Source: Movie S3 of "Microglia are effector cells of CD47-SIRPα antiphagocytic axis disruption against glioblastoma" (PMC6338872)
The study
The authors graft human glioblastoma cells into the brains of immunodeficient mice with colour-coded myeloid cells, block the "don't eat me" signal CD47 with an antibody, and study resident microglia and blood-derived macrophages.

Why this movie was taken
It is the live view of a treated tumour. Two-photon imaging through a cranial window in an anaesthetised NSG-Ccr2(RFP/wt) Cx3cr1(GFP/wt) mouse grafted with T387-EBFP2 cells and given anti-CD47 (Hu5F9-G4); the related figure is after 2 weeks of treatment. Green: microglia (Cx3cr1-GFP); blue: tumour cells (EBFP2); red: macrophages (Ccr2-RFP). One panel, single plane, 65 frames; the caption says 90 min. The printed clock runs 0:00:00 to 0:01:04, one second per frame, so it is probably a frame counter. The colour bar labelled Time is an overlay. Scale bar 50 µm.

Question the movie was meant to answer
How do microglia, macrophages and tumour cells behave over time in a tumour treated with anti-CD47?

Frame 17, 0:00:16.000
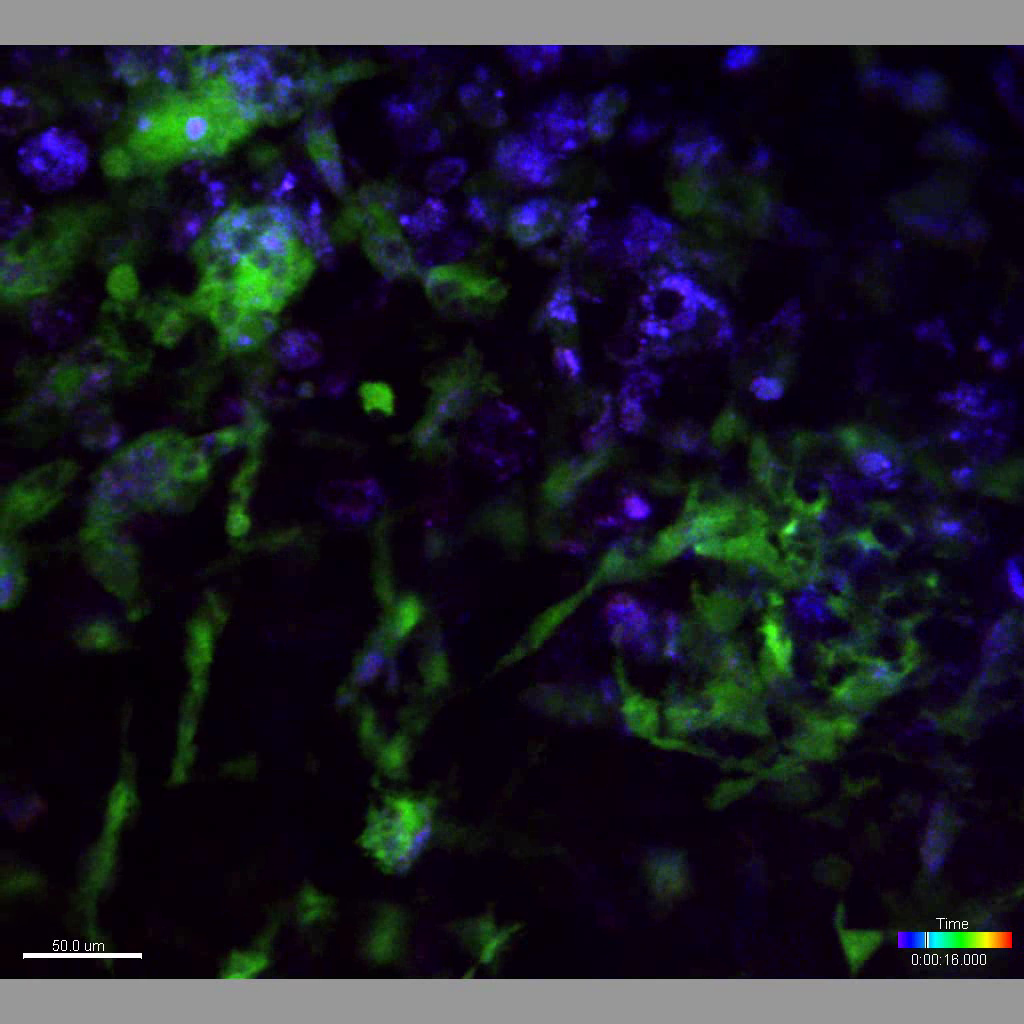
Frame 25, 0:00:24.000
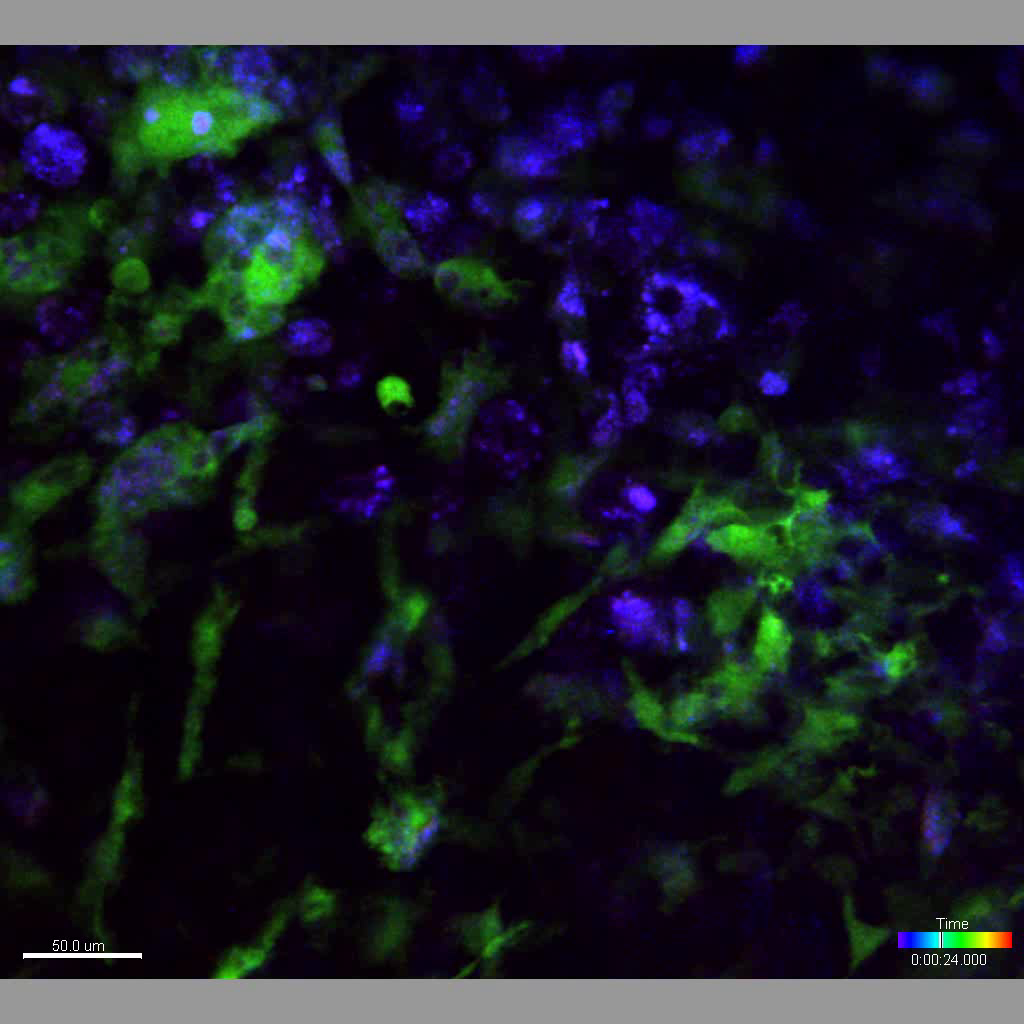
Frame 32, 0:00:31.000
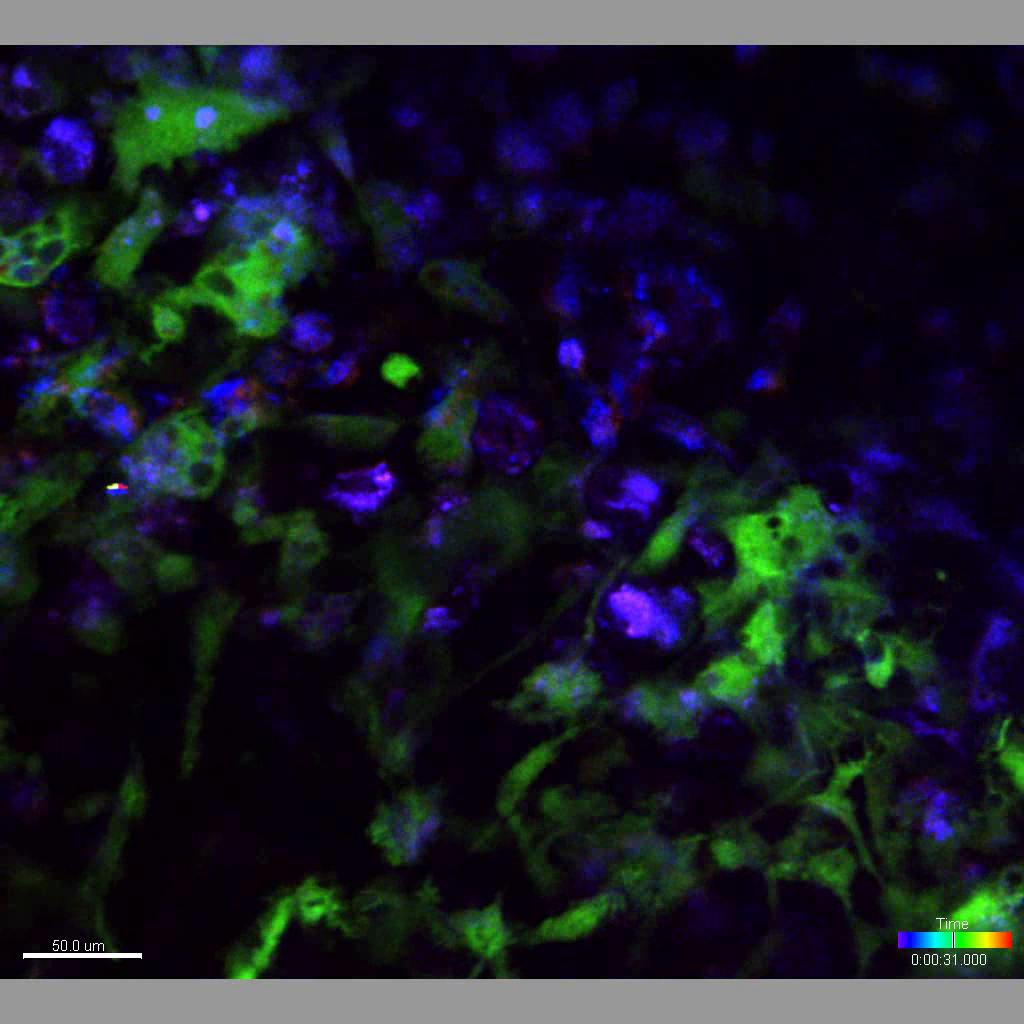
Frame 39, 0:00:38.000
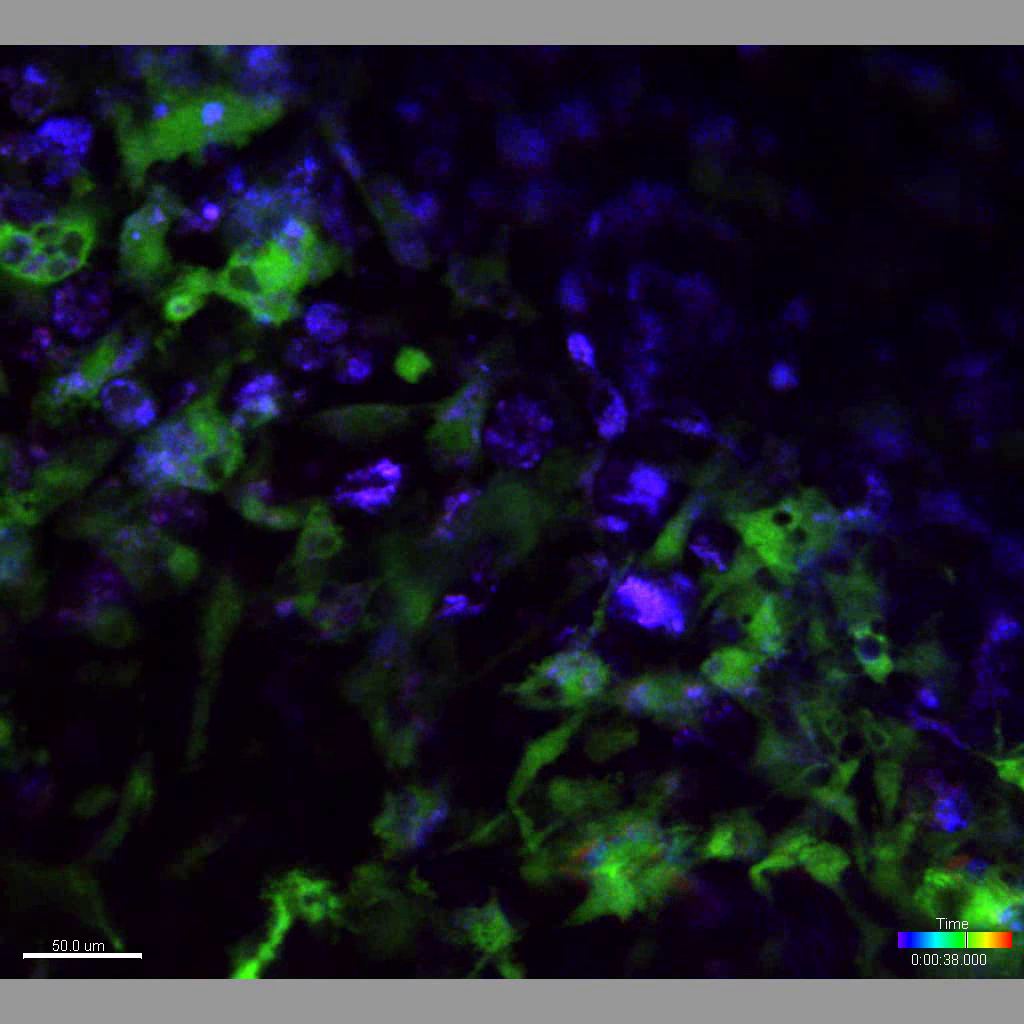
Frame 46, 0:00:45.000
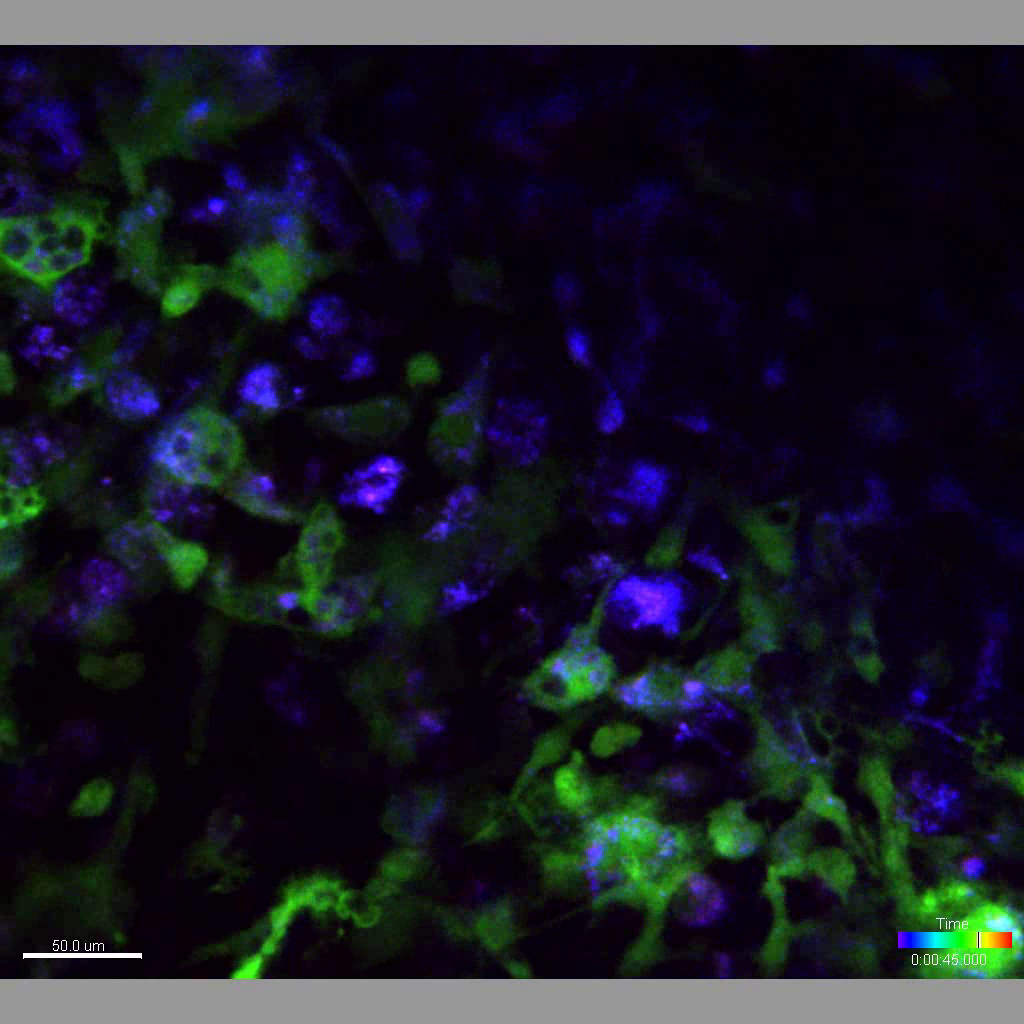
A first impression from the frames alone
Curved arms, knot, ring and crescent beside a tumour particle: a possible phagocytic sequence, with repeated opening. Seen: curved GFP arms (17-22) draw into a bright knot against an EBFP2 particle (24-26). Two arms then rise into a ring about 7-8 µm wide (28-30), open to a crescent (32) and close again (35-41). The space is dark at first and looks faintly bluish later, while the particle at its base fades. Known: phagocytic and macropinocytic cups form by actin protrusion within minutes, and macropinosomes of several µm occur in macrophage-lineage cells. Inference: the ring may be a stalled or repeated engulfment attempt, or a large macropinosome next to cargo already inside. The new part is the apparent reopening, since a completed cup would seal. Depth drift from about frame 25 could slice one fixed vacuole at successive levels.

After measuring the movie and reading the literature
A microglial ring seen through shifting focus
One microglial cell in this movie shows a hollow ring beside a bit of tumour that seems to form, thin on one side and close again, but the imaged layer of tissue changes almost completely during the movie, so a mostly fixed bubble cut at successive depths is the likelier, unproven explanation.

One microglial cell beside the green basket shows a blue tumour particle, thin arms and then a ring from frame 29 to about 45. The shapes described by the first reader are mostly right. At frames 31-33 one side of the ring thins over 50-90°, then looks nearly closed, in two separate measurements. The thinnest wall remains brighter than the hole, so opening is not shown.

No depth record exists for this cell, so the deciding test cannot be run. What is clear is that the movie does not stay in one layer. Green correlation falls from 0.95 between neighbouring frames to 0.11 at 40 frames, and tumour signal falls too, whereas the stable movie S2 keeps 0.88 at 55. Some 486 blobs of comparable width appear and vanish with median lives of 22-24 frames; the ring's 17 frames are ordinary. Arms, ring and fading are what successive sections through a mostly fixed hollow structure could give. That is inference, about 65% likely.

Several results go against it. Transient gaps occur in 15 of 41 other holes, but in 0 of the 6 followed without tracking jumps, and few coincide with frames 32-34. The target changes faster than 95% of comparable patches in 2 of 9 comparisons. Its similarity to frame 30 dips at frame 36 and partly recovers at 38, which a one-way sweep alone would not give; the sheared frames 34-36 may account for it. The ring's width does not grow and shrink like a sectioned sphere. Some real movement, including partial reopening (about 8%), stays possible.

Blue in the ring is only modestly above background and strongest near the particle; it does not show captured tumour. The particle fades with the whole cell, so digestion is untested.

The paper reports phagocytosis in S3 and S4, but its text, Fig. 5 and supplement do not describe this event. The nearest opened paper shows aborted cups in zebrafish microglia; a review warns of false motion from small focal shifts.

For any later use: S7, captioned untreated, matches S3, captioned treated, in 7 of 7 tested frames, and the text and supplement number the filament movies differently. The treatment state is therefore uncertain, and the scale bar may be uncalibrated.

Verdict: real shapes, probable depth effect, reopening not shown.

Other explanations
1. Real cup or process closing round a void or tumour piece, no true reopening: about 20%. For: two arms precede the ring; local change is fast. Against: a sweep gives the same order; the lumen is not clearly tumour-filled.
2. Real partial reopening or repeated engulfment: about 8%. For: 50-90° gap at frames 31-33 between near-closed frames by two measurements; 0 of 6 strictly tracked controls did this. Against: residual wall in every frame, lateral motion in the same frames, one cell, no depth control.
3. Large macropinosome beside cargo: about 7%. Dark lumen fits; no fluid tracer or membrane marker, so untested.
A z-stack shown as a time series would be a form of the best explanation. Methods describe 1-µm-step volumes, but my size estimates do not separate stack from drift.

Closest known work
PMC9674339 (opened) is nearest: zebrafish microglia form phagocytic cups; almost 60% close and about 40% are aborted, including cups released again. Same: microglial cup that may fail. Different: zebrafish, membrane label, volumetric imaging, apoptotic neurons. Left as new if real: a partial reopening and re-closing beside a glioma fragment in a mouse, in one cell; not shown here.
PMC7187339 (opened): small lateral or axial movement can mislead about displacement of microglial processes. Same artefact; no cup example in the passages read.
PMC5124743 (abstract only): live microglia-glioblastoma contacts in zebrafish.
PMC11542918 (abstract only): giant vacuoles by a macropinocytosis-like process in other cells.

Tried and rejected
Correction to my first draft: it said the target lay within the usual range at lag 1; in frames 33-43 it does not. The first hole count (30 of 46) scored faded or lost holes as open and is replaced by; in a check the target itself was not flagged, as its window began at frame 30. A check flags the target, so the measure can detect the case. Correlations in a check were inflated by grey borders and overlays; S2 and S6 were recomputed, S7 dropped. S6 also decorrelates within its image (0.06-0.07 at long lag), so it is no stable control. The round-cell track failed. The S4 rate failed in a check (scale bar misread). 'S3 is a z-stack' was considered and not adopted. Cup-reopening searches gave no match by title or opening.

